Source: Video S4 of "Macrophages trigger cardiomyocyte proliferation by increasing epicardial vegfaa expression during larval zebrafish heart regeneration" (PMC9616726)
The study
The authors use a laser to injure the tip (apex) of the ventricle in living, anaesthetised zebrafish larvae 3 days after fertilisation, and study macrophages and heart muscle cells (cardiomyocytes) afterwards.

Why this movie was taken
It is part of the basic description of the laser lesion. Propidium iodide (PI), which labels necrotic cells, was injected into the circulation just after injury. Green is shared by two markers: mpeg1:GFP (macrophages) and myl7:h2b-GFP (cardiomyocyte nuclei). Magenta is also shared: myl7:mKateCAAX (cardiomyocyte membranes; listed in the text but not in the video's short caption) and PI, labelled "PI (high)", the brightest magenta. A white line in the opening view marks the pericardium. Single panel, light-sheet imaging synchronised to the heartbeat so the beating heart appears still. The printed clock runs from 1.0 to 1.9 hours post injury (hpi); the methods give scans every 3-5 min. Scale bar 50 µm.

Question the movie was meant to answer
What becomes of the PI-labelled cells during this period, and how do macrophages behave in relation to them?

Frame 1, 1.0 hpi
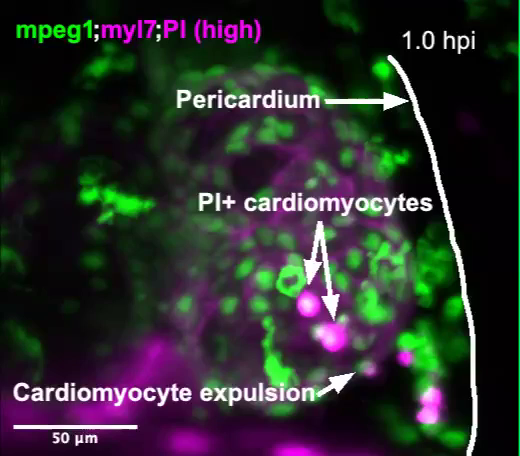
The larval ventricle is a thin wall of electrically coupled cardiomyocytes that pumps blood and sits in the fluid-filled pericardial cavity. Macrophages survey such tissue and, in other wounds, engulf dead cells or nibble pieces from them (PMC6962235). Here the laser has killed cardiomyocytes at the apex. PI, excluded by intact membranes, enters ruptured cells and binds their nucleic acid, so its brightest signal marks necrosis. The question is whether these corpses are eaten, shed from the wall or left to disintegrate.

At 1 hpi the lesion still holds its dead: two rounded PI-high bodies about 10-11 µm across lie among the small oval H2B-GFP nuclei of surviving myocardium. The one nearer the ring-shaped cell has a GFP-positive core centred in its PI, as a ruptured cardiomyocyte with chromatin still inside would; the other has GFP-positive remnants against its flank. A smaller GFP- and PI-positive body sits at the wall's outer edge, where the authors mark expulsion, though one frame cannot show it moving. More PI-positive material already lies in the pericardial cavity, perhaps shed earlier: a small PI-only sphere and a larger two-lobed mass.

Macrophages, recognisable despite the shared GFP by their larger, irregular shapes, are already nearby. An elongated one lies near the apex, and others probably make up the GFP-bright cells beside the pericardial PI material. A ring-shaped cell, probably a vacuolated macrophage, nearly touches one corpse, but its hollow contains no PI-bright cargo, so engulfment is not established.

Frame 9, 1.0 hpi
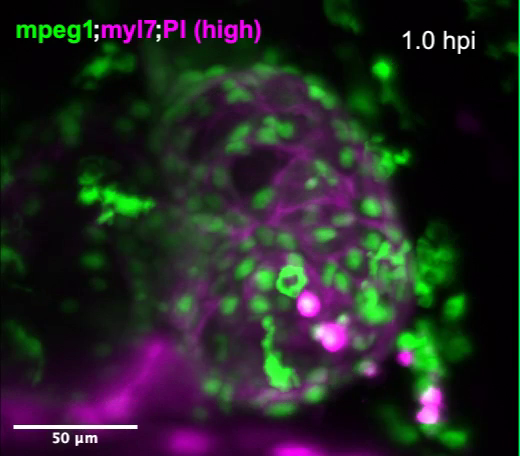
The heart is at the same moment as before: the clock still reads 1.0 hpi, and every corpse and macrophage keeps its position and outline. This looks like a held time point, so the macrophages' stillness says nothing about their motility, and expulsion remains untested.

With the labels gone, more of the surviving myocardium is visible. Cardiomyocytes above the lesion still show mKateCAAX-marked membranes and compact oval H2B-GFP nuclei without bright PI, and similar nuclei line the apical edge. Necrosis therefore appears confined to a few cells near the apex, leaving neighbours that could probably close around the dead cells or squeeze them out.

The small body at the wall's outer edge combines GFP and magenta signal, which fits a dying cardiomyocyte whose H2B-GFP nucleus has taken up PI. Because both channels are shared, a macrophage holding PI-positive debris, or overlap in depth, could look similar.

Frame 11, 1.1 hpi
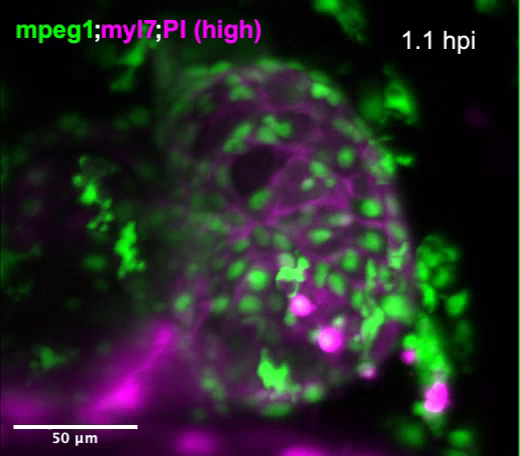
Macrophages are now visibly remodelling around the lesion within minutes, while the corpses stay in place but already begin to lose content. The nearer corpse's GFP-positive core dims by about a third and its PI disc contracts slightly, whereas surviving nuclei beside it keep their H2B-GFP; PI itself is still too bright on this display to show an early loss. Chromatin may therefore be escaping or degrading from the start.

The ring-shaped cell opens into an irregular body and keeps a thin loop around its dark hollow. Its lower edge reaches the nearer PI-high corpse, and a small GFP-positive strand, possibly its process, appears along the corpse's flank. Cardiomyocyte nuclei do not reshape like this, which strengthens its identity as a macrophage. It is probably probing the corpse, since the PI signal stays round, bright and outside the hollow.

The elongated macrophage near the apex draws in its long extension and becomes compact without approaching a corpse. Macrophages along the outer wall extend toward the small GFP- and PI-positive body, which stays at the wall's edge. Contact and motility are therefore evident, but neither uptake nor expulsion is.

In the pericardial cavity, the two-lobed PI material now appears as one mass beside GFP-bright cells, through rotation, compaction or handling by macrophages.

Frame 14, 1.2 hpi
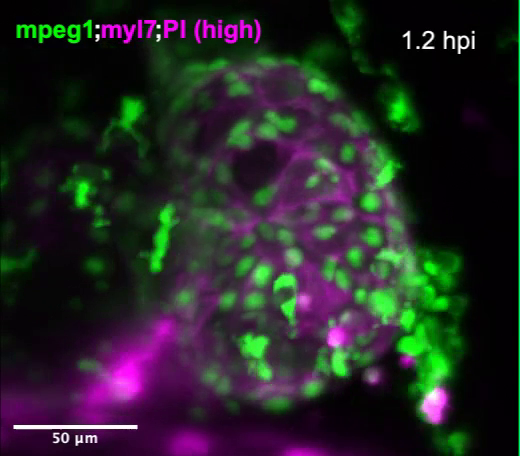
The corpses begin to lose their PI signal as macrophages work at their margins. The macrophage beside the nearer corpse stretches a long process down its flank, confirming that the earlier strand was probably its own, then pulls it back. Over the same minutes that corpse shrinks from a bright sphere about 9 µm across to a dim 6 µm remnant, quickest after the process has spread along it, and its GFP-positive core fades too. Loss of both labels fits loss of chromatin better than loss of dye alone. The macrophage's hollow stays dark, so whole-cell engulfment is not supported. The necrotic cell may be breaking up and leaking its contents, the macrophage may be removing pieces, or the corpse may be sliding out of the imaged depth.

A second macrophage near the outer wall moves inward and presses against the other corpse. That corpse had begun to contract before this contact and has now lost about a third of its PI-high area, though it stays bright, so touch is not needed to start the loss.

On its way the second macrophage reaches an arm to the small GFP- and PI-positive body, which then comes away from the wall: a dark gap opens and the body lies about 4 µm farther out. This is detachment of a dying cell or fragment from the outer surface, but its passage through the wall was not seen, and whether the macrophage dislodged it is unknown. The small PI-only sphere in the cavity is dimming as well. A more distant macrophage elongates and migrates toward the ventricle, as recruitment would require.

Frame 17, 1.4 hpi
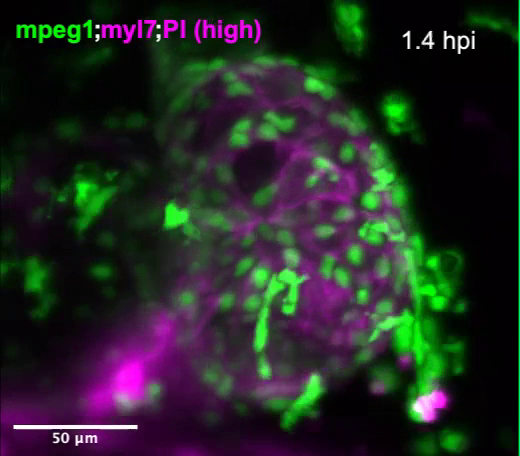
Both PI-high corpses have now lost their signal from the apical wall, apparently without being swallowed whole. The dim remnant goes first; the second corpse then shrinks and fades in place over successive scans, leaving only faint patches. The macrophage below it stretches back toward the apical edge but keeps a process against the corpse's margin until the PI is nearly gone, then leaves, carrying no PI-bright cargo. A faint PI-positive speck appears at the edge of the ring-shaped macrophage after the first corpse fades, so a small bite is possible. Steady shrinkage in place favours disintegration with loss of PI-bound nucleic acid, but contact throughout means macrophage nibbling, described for necrotic cells in other work (PMC6962235), cannot be separated from it. Movement out of depth also remains possible.

The ring-shaped macrophage's hollow collapses late in the interval, so it was probably a transient vacuole or a loop of cytoplasm. The compact macrophage near the apex stretches to about 35 µm and touches that cell, showing rapid crawling through the lesion.

Outside the wall, the small GFP- and PI-positive body drifts farther out, about 9 µm from where it sat against the wall at 1.1 hpi, and dims as a faint GFP-positive cell, probably a macrophage, arrives beside it. The PI-only sphere fades by a similar fraction. The larger pericardial PI mass stays bright, and its GFP-positive rim suggests macrophage contact or partial wrapping.

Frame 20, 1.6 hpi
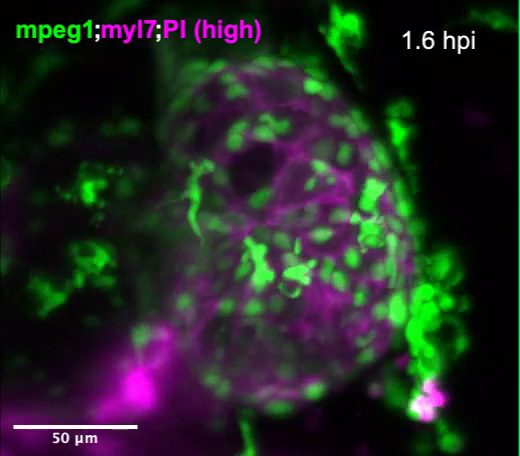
With the PI-high corpses gone from the apical wall, macrophages keep patrolling the lesion and none there visibly carries PI-bright cargo. This weakens whole-corpse engulfment, although small or digested fragments could escape detection. The stretched macrophage pulls in its long trailing end within one or two scans, bunches against the ring-forming macrophage, then separates from it by 1.6 hpi. The ring-forming cell makes another thin loop around a PI-dark hollow. Such loops are therefore recurrent, probably membrane ruffles or fluid-filled vacuoles rather than lasting corpse-containing phagosomes.

Where the second corpse disappeared, a neighbouring macrophage withdraws its process and rounds up against the wall, while another at the apical edge moves away from the ventricle. Farther off, a compact macrophage unfurls into a slender, branched form, as if surveying.

Outside the wall, the small GFP- and PI-positive body stops drifting but loses about a third of its remaining PI signal, and the PI-only sphere in the cavity fades by a similar amount. Both keep dimming in open fluid without visible uptake, so leakage or breakdown of nucleic acid, or gradual loss of dye fluorescence, may be enough; in other work serum nucleases degrade necrotic chromatin without leukocytes (PMC6962235). The larger pericardial PI mass remains bright and lobed, still touching GFP-bright cells, so contact alone has not cleared it.

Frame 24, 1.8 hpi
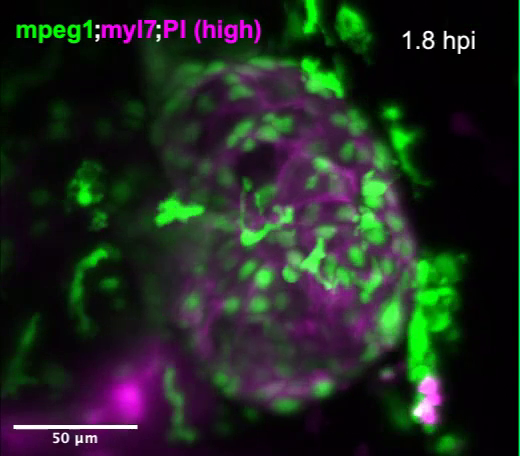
Macrophages spread out from where the corpses disappeared, and another settles on the ventricle, so patrolling outlasts the local PI-high signal. The formerly stretched macrophage first stays compact, then sends out two thin processes and crawls about 10 µm away from its neighbour, probably sampling intact myocardium whose H2B-GFP nuclei barely change. The ring-forming macrophage keeps its thin loop until 1.7 hpi, then loses it and becomes compact and forked, supporting a transient loop rather than a corpse-containing phagosome. The branched macrophage has meanwhile retracted into a compact body and moved off the ventricle's margin. Another, presumably the same cell in successive scans, travels along the pericardial side and settles on the ventricle's surface roughly 100 µm from the lesion, so its arrival shows traffic onto the heart but not homing to the wound.

No PI-high body returns to the apical wall, making temporary drift out of depth less likely. Outside it, the small pale body shifts about 6 µm in a single scan, partly back toward the wall, and looks more compact, unless a second fragment has come into view. Its motion is therefore not a steady outward expulsion; it seems to float free or be pushed about. The PI-only sphere fades almost to nothing. The larger PI mass rearranges into a bright stack against GFP-bright cells, so that necrotic material remains in the pericardial cavity, uncleared despite macrophage contact.

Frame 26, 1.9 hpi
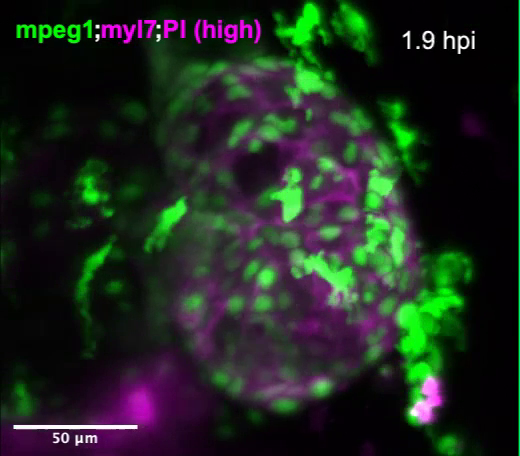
Macrophages keep scanning the injured ventricle, and one makes brief contact with debris just outside it. The macrophage that had rounded up against the wall near the second corpse's former site becomes spherical and slides toward the small GFP- and PI-positive body, overlapping its position for a single scan. By 1.9 hpi it has left, perhaps joining the GFP-bright cells now pressed against the wall. The body remains but is much dimmer, so the macrophage may have removed a piece, or it may simply be continuing the slow loss of PI it had shown for most of the hour. No PI-bright cargo is seen inside a macrophage.

On the wall, the macrophage with two thin processes retracts them within about two scans and crawls away from the lesion. The forked cell instead moves back about 15 µm in one scan and spreads over the lesion border, then elongates with a fringe of fine protrusions, consistent with active probing of the place the corpses left.

The pericardial PI mass stays bright beside its remodelling macrophage cluster, while the PI-only sphere is now barely detectable. Over this period, then, apical corpses lose PI signal without visible whole-cell engulfment and small pieces in the cavity fade too, leaving only the large mass bright. Expulsion fits the small body's detachment and early outward drift, but that drift partly reversed and passage through the wall was never captured.

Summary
Laser injury kills a few cardiomyocytes at the ventricular apex while neighbouring myocardium keeps its mKateCAAX-marked membranes and H2B-GFP nuclei. Ruptured cells admit PI, which binds their nucleic acid. At 1.0 hpi two rounded PI-high corpses, 10-11 µm across, remain in the wall, one with a GFP-positive core that is probably its nucleus. A small GFP- and PI-positive body sits at the wall's outer edge, and a PI-only sphere and a larger PI mass lie in the pericardial cavity. Macrophages are already present. At 1.1 hpi one touches the nearer corpse, whose GFP core is already dimming, and by 1.2 hpi it has run a process along it as the PI fades; another presses on the second corpse and stays in contact until its PI is nearly gone. Both corpses lose their signal by 1.4 hpi, with no visible whole-cell uptake. The small body detaches from the wall by 1.2 hpi, drifts about 9 µm outward by 1.4 hpi, shifts partly back after 1.6 hpi and fades by 1.9 hpi. The PI-only sphere fades steadily, while the larger mass rearranges but stays bright against GFP-bright cells, probably macrophages. Macrophages keep stretching, retracting and crawling until 1.9 hpi, some away from the lesion and one back over its border, while surviving cardiomyocyte nuclei largely hold their arrangement.

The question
The movie answers partly. The PI-high corpses in the wall shrink progressively, vanish by 1.4 hpi and do not return. One loses its GFP core along with PI, which fits loss of chromatin. Macrophages touch and probe them, but none visibly engulfs a whole corpse or carries PI-bright cargo away. Disintegration in place fits best; small bites remain possible, since contact lasts through most of the fading and a faint PI-positive speck appears at one macrophage's edge. Quenched or digested cargo, bleaching and movement out of depth are not excluded. Expulsion is partly supported: the small body is followed from the wall's outer edge into the cavity, but its exit through the wall precedes the movie and its later motion is not steadily outward. Shared colours leave some cell identities uncertain.

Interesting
First, persistence in the cavity depends on the piece: the small body and the PI-only sphere fade as the wall corpses did, while the large mass stays bright. Size or clustering may slow loss of nucleic acid, or the mass may simply start so far above the display ceiling that its loss is hidden. In other work serum nucleases break down necrotic chromatin without leukocytes (PMC6962235). I am confident of the difference on screen, not its cause. Unsaturated, spectrally separate signals with and without macrophages would test this.

Second, one macrophage forms thin loops around PI-dark hollows (1.0-1.4 and again 1.5-1.7 hpi). These may be ruffles or macropinosomes sampling fluid released by dead cells. The loops are clear, their nature a guess. Fluorescent dextran and a phosphoinositide reporter would distinguish them from phagosomes.

Third, macrophages move onto apparently intact myocardium after the corpses fade, with one well away from the lesion by 1.9 hpi. They may be signalling to or inspecting survivors rather than only clearing debris. I am fairly sure of the movement, unsure of its purpose. Tracking in uninjured hearts would show whether it is injury-specific.

